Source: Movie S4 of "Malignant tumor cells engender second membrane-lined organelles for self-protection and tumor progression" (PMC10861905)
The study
The authors study membranous structures that they describe around cancer cells, outside the plasma membrane. They call a closed one a cytocapsula and a tube-shaped one a cytocapsular tube (CCT). They examine them in cultured cancer cell lines and in human tissue sections.

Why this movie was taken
It is part of the description of cell behaviour inside CCTs in culture. The text says the cells are MCF-7 human breast cancer cells in a 3D CC/CCT culture kit matrix, several of them in a single long CCT; the movie caption itself does not name the cell line. It is label-free, greyscale time-lapse, described as differential interference contrast (DIC), so no colour or marker reports a molecule; grey levels reflect only optical contrast. There is one tall, narrow panel, 85 frames, with no treatment mentioned. No clock or scale bar is visible in the frames supplied, and the frame interval and scale are not given in the available text.

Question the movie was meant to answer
How do several cells in one tube behave over time, in position, shape and relation to each other, and what does the tube around them look like meanwhile?

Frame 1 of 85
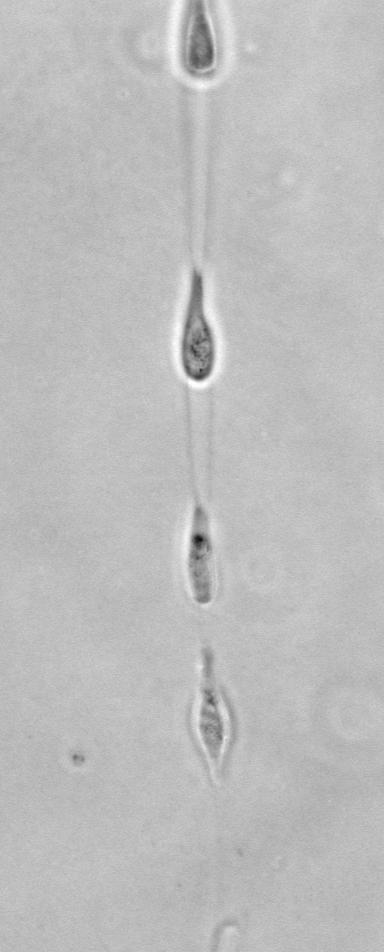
Several cancer cells, probably MCF-7 as the text indicates, sit single file in what the authors identify as one long cytocapsular tube: a membranous sleeve lying outside the cells' own plasma membranes. In other systems, cells confined to a narrow channel elongate and move along its axis, using actin-driven protrusion and actomyosin contraction to push or squeeze against the walls. MCF-7 cells normally form cohesive, E-cadherin-linked clusters, so separated, elongated cells would be a marked departure. The movie asks whether such cells travel, change shape or make contact, and whether the tube changes with them.

At the start, four cells are aligned but apart. The first three taper toward the same end of the file and are blunt at the other, suggesting shared polarity; a still cannot tell whether the taper is a leading protrusion or a trailing tail. The fourth is spindle-shaped, pointed at both ends, so its polarity is less clear. Faint paired lines bridge the gaps between the first three cells, consistent with tube walls, but fade around the third-to-fourth gap, so continuity there is unproven. Without a membrane marker, these lines could also be edges of a track in the matrix or thin cell-derived material.

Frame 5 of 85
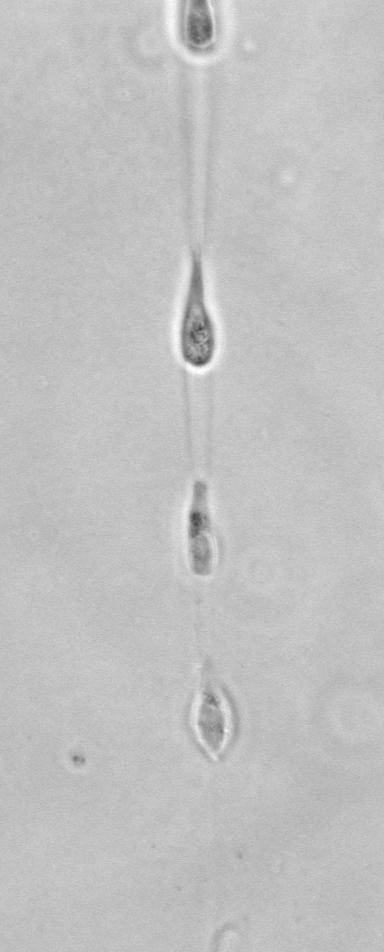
The first three cells are migrating along the file toward their tapered ends, while nearby debris stays put, so the whole field is not drifting. This settles the earlier uncertainty: the taper is the leading end and the blunt end is the rear. Their advance is steady but not identical. The third cell gains slightly on the second, and its tip broadens from a point to a squarer front, probably as cytoplasm pushes into the protrusion. A rounded, bright-edged outline also appears along its rear half, possibly a bleb or the nucleus coming into focus.

The fourth cell barely moves. It draws in its rear point and its front process thins and fades, leaving a more compact body and a wider gap to the third cell. Contraction with weak adhesion is one guess.

The paired lines persist behind the second cell as it advances, so they do not travel with it. This fits a tube wall, or a track left in the matrix. The faint strand in the third-to-fourth gap could be wall or a retraction fibre.

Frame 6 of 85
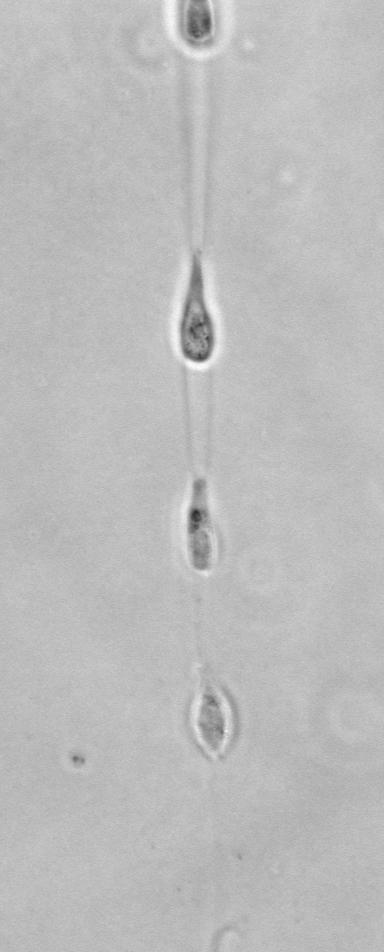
The first three cells keep migrating in the same direction, each by only a small fraction of its length, and the fourth still lags behind. The second cell's rear moves up while its thin tip hardly advances, so its body shortens slightly. That fits rear contraction pushing the cell body into an already extended protrusion, though one short step cannot establish a cycle. The third cell keeps its squared front and moves about as far as the second, so its earlier slight gain does not clearly continue. The bright-edged outline travels with its rear half, so it belongs to the cell.

The paired lines between the second and third cells hold their position and spacing as the second cell's rear leaves them, neither collapsing nor bulging. This fits a self-supporting tube wall, but a groove in the matrix would look the same.

The fourth cell's remaining front process fades further while its body stays nearly in place, probably retraction, though a thin process leaving focus is possible.

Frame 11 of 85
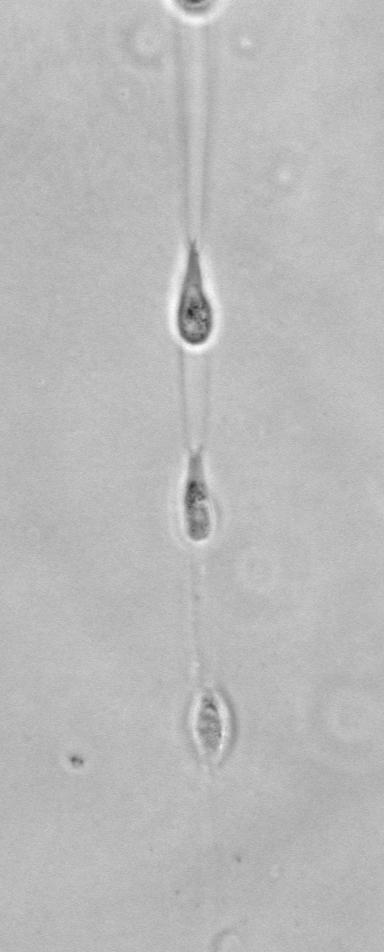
The file is becoming unevenly spaced because the migrating cells advance at different speeds. The first and third cells cover roughly twice the distance of the second, so the third closes on it while the first pulls away and has almost left the field. The third cell's gain, doubtful in the last note, is now clear. Each cell therefore seems to run its own motor rather than being carried by a shared flow in the tube, though local differences in grip or confinement could also set their speeds.

The second cell's body keeps advancing while its tip stalls and then extends again, so protrusion and body movement are only loosely coupled. The third cell's squared front splits into fine prongs reaching toward the converging paired lines, perhaps actin-based probing or wall adhesion.

The lines remain open between the second and third cells. Specks along the strand behind the third cell stay put as it departs, favouring a wall, track or anchored fibre left behind. The fourth cell remains in place, with its rear point blunter.

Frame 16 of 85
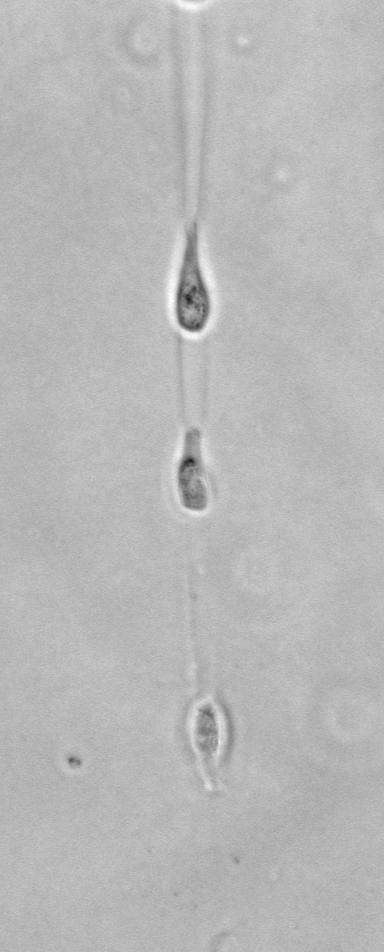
The file is losing its shared polarity: the fourth cell, which had been drawing in its processes, now grows a new one from its rear, away from the other three. This process lengthens progressively, bends, then splays into a small forked foot, while the cell's front draws back slightly. That probably reflects actin-driven protrusion and new matrix adhesion at the former rear, the start of a polarity reversal; a cell exploring without committing would look the same so far. The sideways-splayed foot also gives no sign of a tight sleeve around this end.

The third cell's prongs give way to one blunt, granule-poor protrusion, with granules packed behind it. Its rear advances further than its front, so it shortens, consistent with rear contraction. It still gains on the second cell, but the gap remains and there is no contact.

The second cell advances more slowly, stretching slightly. The lines behind it stay open and nearly parallel, while the strand left behind the third cell stays put.

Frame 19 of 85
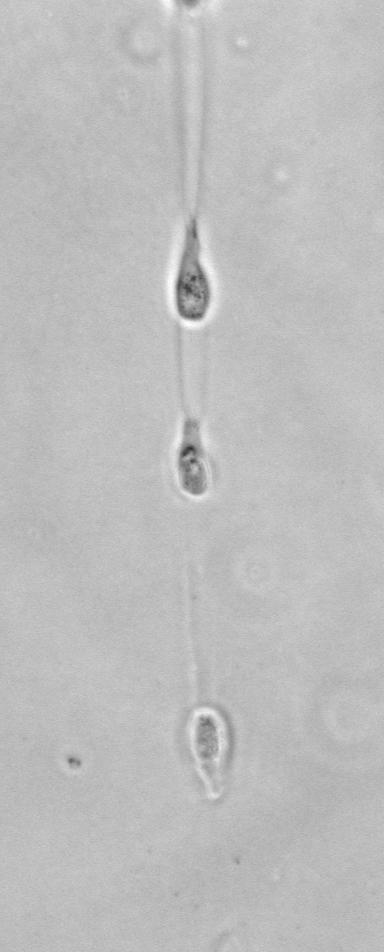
The fourth cell is now committing to the reversal that was only tentative before. Its body moves toward the new process, away from the other three, while its old front rounds up and draws back the same way. The forked foot gathers into a single blunt tip and advances slightly, and the process thickens at its base. Probably the foot has gripped and contraction is pulling cytoplasm in behind it.

At the other end of the file, the first cell's dark rear edges back into view after nearly leaving. Backward migration or a bulging rear could explain this, since its front is out of sight.

The second and third cells keep advancing. Both shorten as their rears move further than their fronts, consistent with rear contraction. The third no longer gains on the second; their gap stays about constant, without contact. Granules at the base of the third cell's protrusion regroup into a curved cluster, possibly vesicle or organelle rearrangement.

The paired lines stay open, and the strand behind the third cell stays put.

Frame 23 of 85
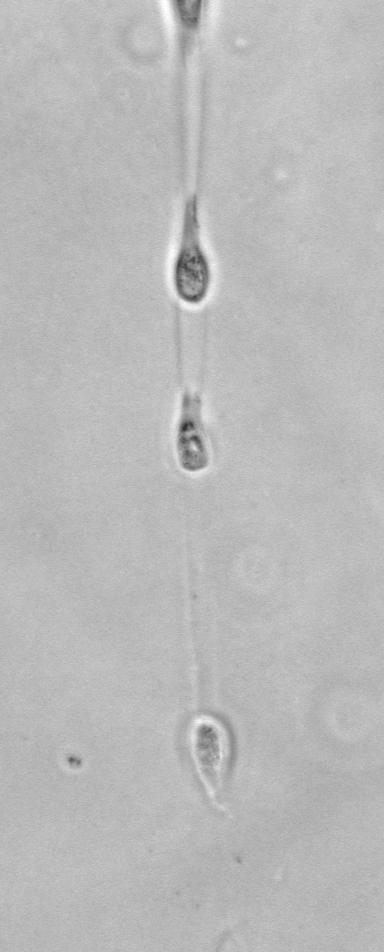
The first cell has reversed: its body re-enters the field step by step and its former rear draws out into a taper pointing back at the second cell. That settles the last note's doubt, since a bulging rear alone would not bring in so much cell body. The first and second cells now approach head-on between the same paired lines, which stay open. With the fourth cell also reversed, both end cells have switched direction independently, which argues further against a one-way flow carrying the file.

The second and third cells keep their original heading, and the third gains slightly. Its squared front splits into two prongs, one along each paired line, and then the notch between them partly fills. Probably actin-driven protrusion follows the walls first and cytoplasm fills in behind. Its curved granule cluster compacts.

The fourth cell becomes a teardrop as its body creeps away and its blunt tip draws out into a thin, sideways-bent filament, probably renewed probing of the matrix.

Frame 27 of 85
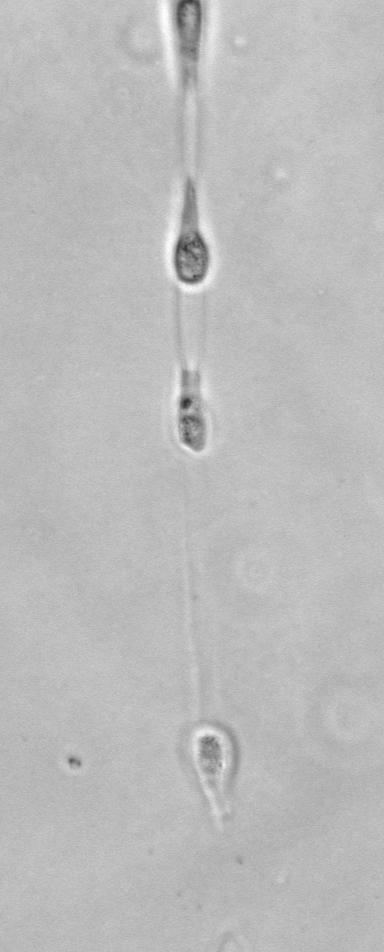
The first and second cells keep closing head-on, still without contact, as the first brings more of its body back into the field behind its lengthening taper. The second does not turn away: its tip stalls and then extends in one quick step while its rear follows, again showing loose coupling between protrusion and body movement.

The third cell repeats its earlier front behaviour. The notch between its two prongs fills, reopens and fills again into a squared, granule-poor front as the cell moves forward. This supports cyclic protrusion along the walls followed by cytoplasmic filling. The paired lines bend inward where they meet this front, and the bend moves with it. Perhaps the cell grips and pulls a pliable wall, though thin prongs reaching outward could look alike. Its granules condense into a compact dark spot, while a rounded outline, possibly the nucleus, becomes clearer behind.

The fourth cell creeps farther away; its bent filament gives way to a straighter, thicker process with a small side branch, consistent with continued probing.

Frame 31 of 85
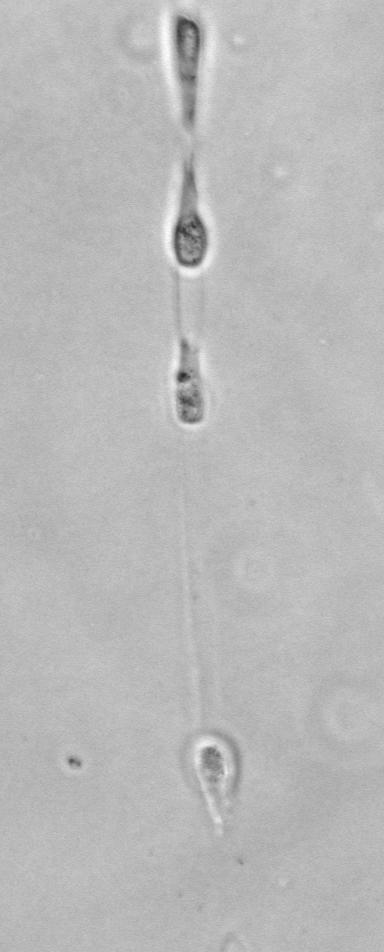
The first and second cells are about to meet: their tapered fronts have closed most of the gap, the first covering more of it. The first cell now lies wholly in view with a blunt rear, so its polarity has fully reversed. The paired lines between the two tips, still open earlier, draw together into a narrow waist. Perhaps both fronts pull a pliable wall inward, but overlapping tips and their bright edges could mimic this. Touching is not clear, and neither cell turns away.

The third cell gains on the second again. Its two prongs become unequal: the one along the more distinct line extends while the other draws back, so its front turns lopsided. Probably protrusion is concentrating where grip is better. The dark spot moves forward with the cell, so it is probably intracellular cargo.

The fourth cell creeps on, its body advancing more than its tip and its side branch fading. That fits one probing branch being abandoned as the body follows the main process.

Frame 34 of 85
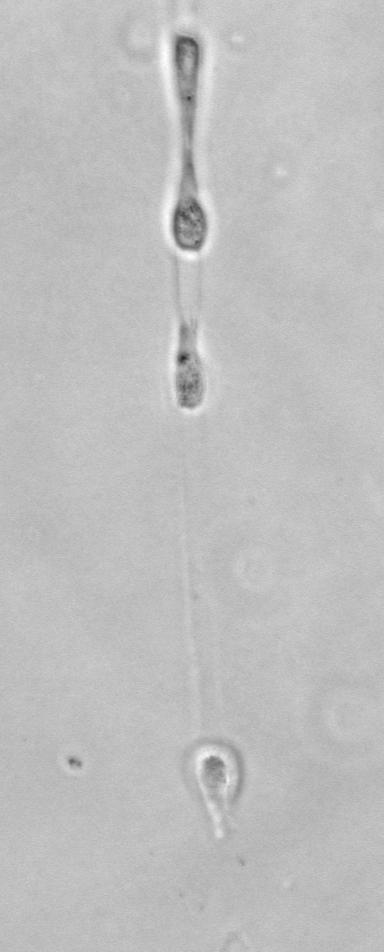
The first and second cells have now met head-on: the gap between their tapered fronts darkens and then becomes a continuous thin bridge. The tips probably touch or overlap, and E-cadherin junctions could follow in MCF-7 cells, but these images cannot show adhesion or fusion. The narrow waist noted earlier lies where the bridge forms, so much of it may have been approaching tips rather than pinched wall.

Neither cell recoils. The first slows as the tips meet, while the second's body keeps coming, so contact-triggered retreat has not begun. Faint paired lines emerge behind the first cell, suggesting that the tube or track continues there.

The third cell keeps pace with the second without closing the gap. Its withdrawn side regrows as fine prongs, making its front more even; the lopsidedness was therefore transient, weakening the idea that grip favoured one wall. Alternating actin-driven probing is more likely. The lines ahead of it stay open.

The fourth cell keeps backing away, and the stretch it has vacated shows a second, fainter line beside the strand. The two lie about as far apart as the pair ahead of the third cell, so the strand is probably one edge of the same path, whose other edge has weaker contrast here. That makes continuity along the file more likely, though it cannot show a closed sleeve around the fourth cell.

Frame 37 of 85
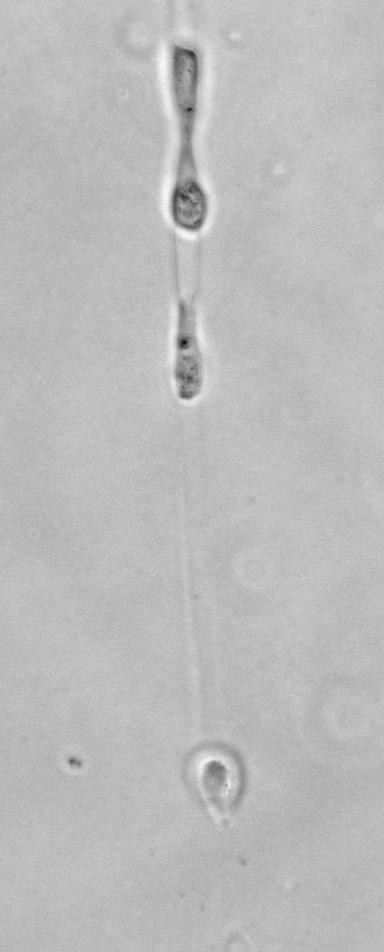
The first and second cells keep pressing together after meeting. The second cell's body advances about twice as far as the first's, and the bridge between them shortens and thickens while the second body rounds up. Neither recoils, so contact has not yet triggered retreat. Continued contraction of each rear probably packs cytoplasm into the joined fronts. Adhesion could help hold them, but the boundary between the cells is unresolved, so overlap, junction and fusion cannot be told apart.

The third cell keeps pace with the second, leaving their gap nearly constant. Its front advances further than its rear, so it lengthens. Its prongs fill into a squared front, then one side leads again, supporting repeated probing and filling. The paired lines stay open behind the second cell but converge on this front, again consistent with pulling on a pliable wall or with fine prongs.

The fourth cell's body creeps on while its process forks briefly and shortens, probably because its tip lost grip and withdrew.

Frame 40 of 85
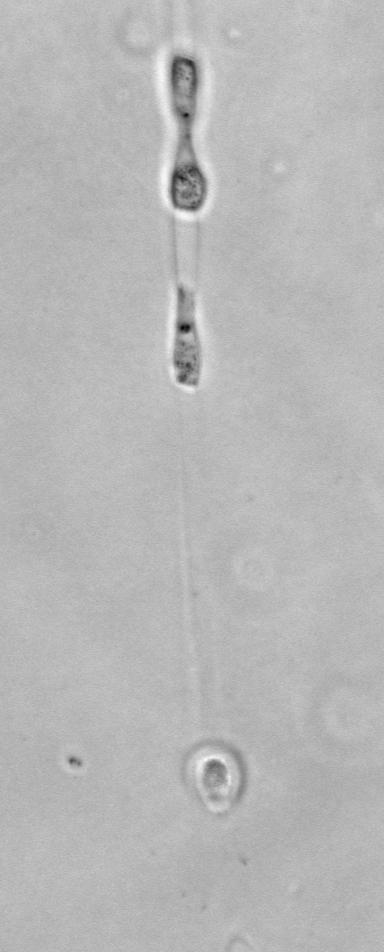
The first and second cells are still being driven together. The second cell's rear advances almost twice as far as the first's, shortening the bridge and broadening its base on the second cell's side, with no recoil. The second cell becomes barrel-shaped, its sides filling the width between the paired lines and its rear flattening. Probably rear contraction packs cytoplasm against a blocked front while the wall limits sideways spread. A dark granule near the first cell's front moves with that cell; nothing visibly passes between them, and the boundary stays unresolved.

The third cell follows slightly more slowly, so the gap to the second widens a little. Its front squares off, then one side leads again, another turn of the probing cycle. Its dark spot now looks two-lobed, so it may be several clustered vesicles. The lines ahead stay open.

The fourth cell stops creeping: its process withdraws and its end rounds while the body stays put. That fits lost grip, so its reversal has stalled rather than become sustained migration.

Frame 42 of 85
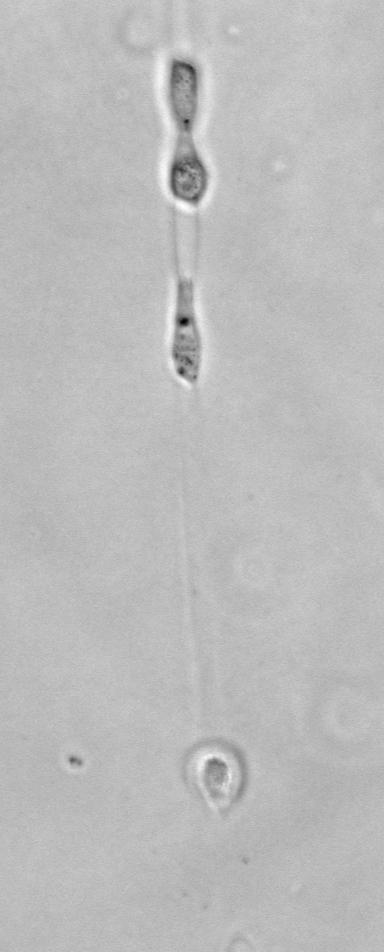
The first and second cells keep packing into one another without recoil, and the push is now nearly even: the first cell's granule moves forward about as far as the second cell's body. The bridge shortens to a brief neck as the first cell's front fills out, probably because contraction drives cytoplasm into the blocked front. The boundary remains unresolved.

The second cell's rear becomes slanted as one side draws forward first, so contraction is probably uneven. Its body is wider than the paired lines behind it, so my earlier "filling the width" was too simple. A pliable wall could stretch around it and narrow again afterward, or the lines may not tightly enclose it.

The third cell matches the second's pace, keeping the gap constant, while its front narrows and its rear tapers obliquely. Its dark spot becomes compact again, fitting shifting clustered vesicles. Faint paired lines appear behind it.

The fourth cell's body stays put but sprouts a small pointed tip, so probing resumes without migration.

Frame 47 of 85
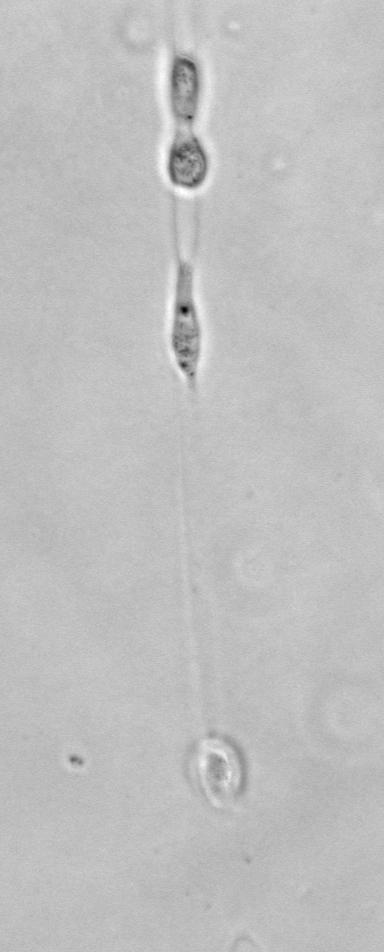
The second cell is now doing nearly all the pushing. Its body keeps advancing and shortens the neck further, while the first cell stops coming forward and its granule and rear end slightly back from where they were. The first cell may be yielding to the push or starting to reverse, but so small a shift cannot separate these. The second cell's slanted rear evens out, so the lagging side has caught up. The boundary between the cells stays unresolved.

The third cell keeps pace, holding the gap, but its front advances more than its rear. It lengthens, and its rear draws into a thin tail, probably where adhesion to the wall or matrix releases late. Its front leads along one side, then squares off again, another probing cycle, while the paired lines still converge on it.

The fourth cell becomes an oblique oval as its pointed tip shortens, and its other end edges toward the strand, with a small dark nub there. That weakens its reversal further, though a return to its first heading is not established.

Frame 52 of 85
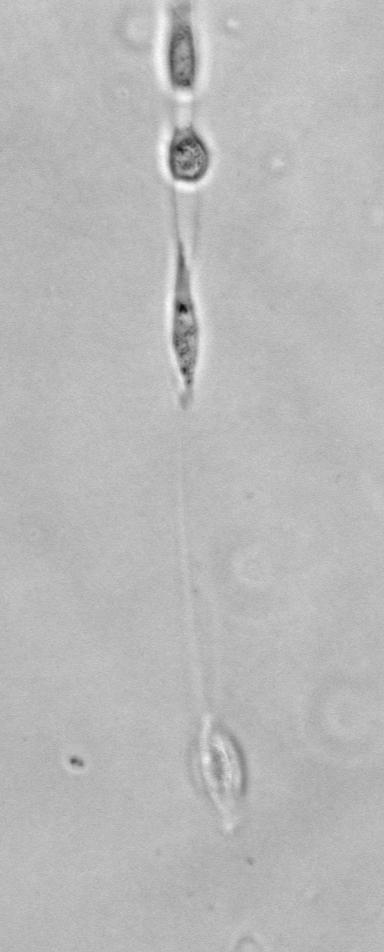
The first cell reverses again and pulls out of the contact, so the two cells touched or overlapped without fusing. A dark process grows from its far end first; its blunt front then withdraws and the neck gives way to a clear gap. That order suggests repolarization and traction broke a weak adhesion. It resembles delayed contact inhibition of locomotion, though a spontaneous reversal would look similar. Faint paired lines span the new gap, consistent with a persisting wall, although retraction fibres could contribute.

The second cell creeps forward slightly, then stalls, still rounded, without chasing its partner.

The third cell's body nearly stops while both ends lengthen. Its front sharpens along one wall line, and its tail thickens and extends backward. The tail is therefore probably a growing protrusion now, not just late-releasing adhesion as I suggested.

The fourth cell becomes a spindle, sending one process toward the strand and another away, its body in place: bipolar probing without a chosen direction.

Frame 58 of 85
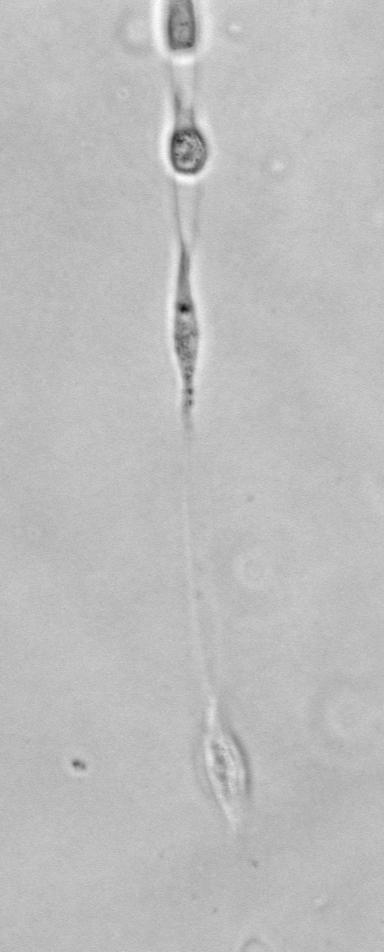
The second cell resumes its original heading once its partner has gone, so the stall I described as not chasing was only a pause. The first cell keeps withdrawing and is again leaving the field. Behind it, the second cell extends a dark prong along one wall line, while its body slips back slightly; then a second prong forms along the other line, and the rounded body moves forward. That order fits actin-driven protrusion regaining grip before contraction pulls the body along. Release from contact may have permitted this, but pursuit is unproven. The paired lines stay open on both sides of it.

The third cell's body stays put, as its dark spot shows, so the gap ahead widens slightly. Its tail lengthens the opposite way and granules line up inside it. Cytoplasm is therefore entering the tail, which supports a growing protrusion and possibly early reversal.

The fourth cell's process extends along the strand toward the third cell while its opposite tip fades, hinting at a return to its first heading, though its body has not moved.

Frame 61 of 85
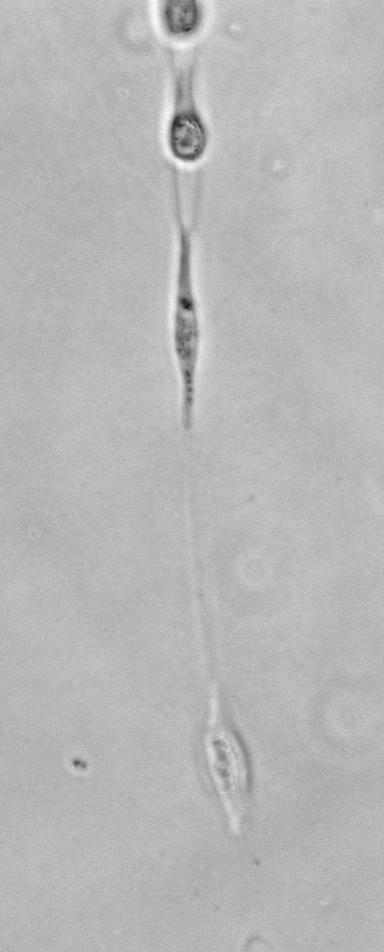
The second cell is migrating again, and it now keeps pace with the first, which is still leaving the field, so the gap between them stays nearly constant. Its two prongs lengthen along the wall lines while the rounded body follows steadily. Actin-driven protrusion and body movement are probably coupled again, but matched speed does not prove that it follows its partner.

The third cell is favouring its original front. This end extends along one wall line, then broadens into a blunt tip reaching the other, while the dark spot moves forward only a little. Its tail stops lengthening, and the granules inside shift slightly toward the body, which weakens the early reversal I suggested. The paired lines stay open ahead of it and their meeting point advances with its tip.

The fourth cell's process edges farther along the strand, but its opposite tip, which I described as fading, forms a distinct small knob. With its body almost in place, it remains bipolar and uncommitted.

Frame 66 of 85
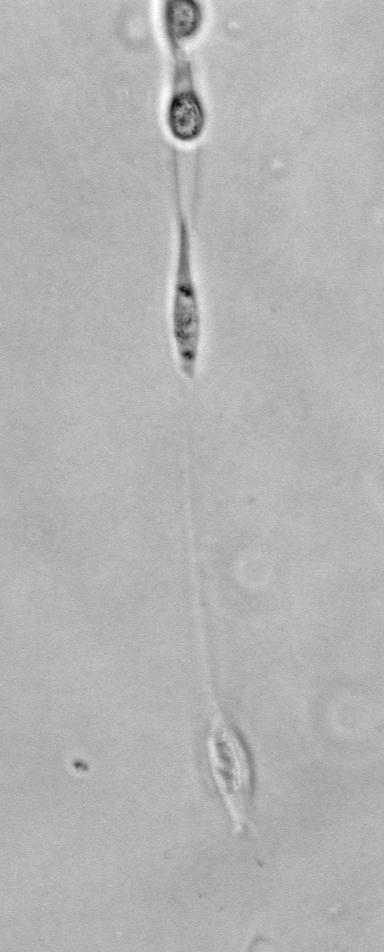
The third cell has dropped the reversal I suggested earlier and is reinforcing its original front. Its tail withdraws steadily, much further than its front advances, so the cell shortens. The granules strung along the tail gather into a second compact dark spot near the rear, while the first spot moves forward with the body. Probably rear contraction and released adhesion draw cytoplasm and vesicles back into the body. The front narrows along one wall line.

The first cell has stopped leaving. Its rounded edge sends a short process back toward the second cell, which keeps advancing behind its prongs, so the gap nearly closes. A second contact is likely but not yet clear; earlier separation has not made either cell avoid the other. The paired lines stay open behind the second cell.

The fourth cell withdraws its process from along the strand while its opposite tip splays into a small fork. With its body almost in place, this weakens the return to its first heading and fits continued bipolar probing.

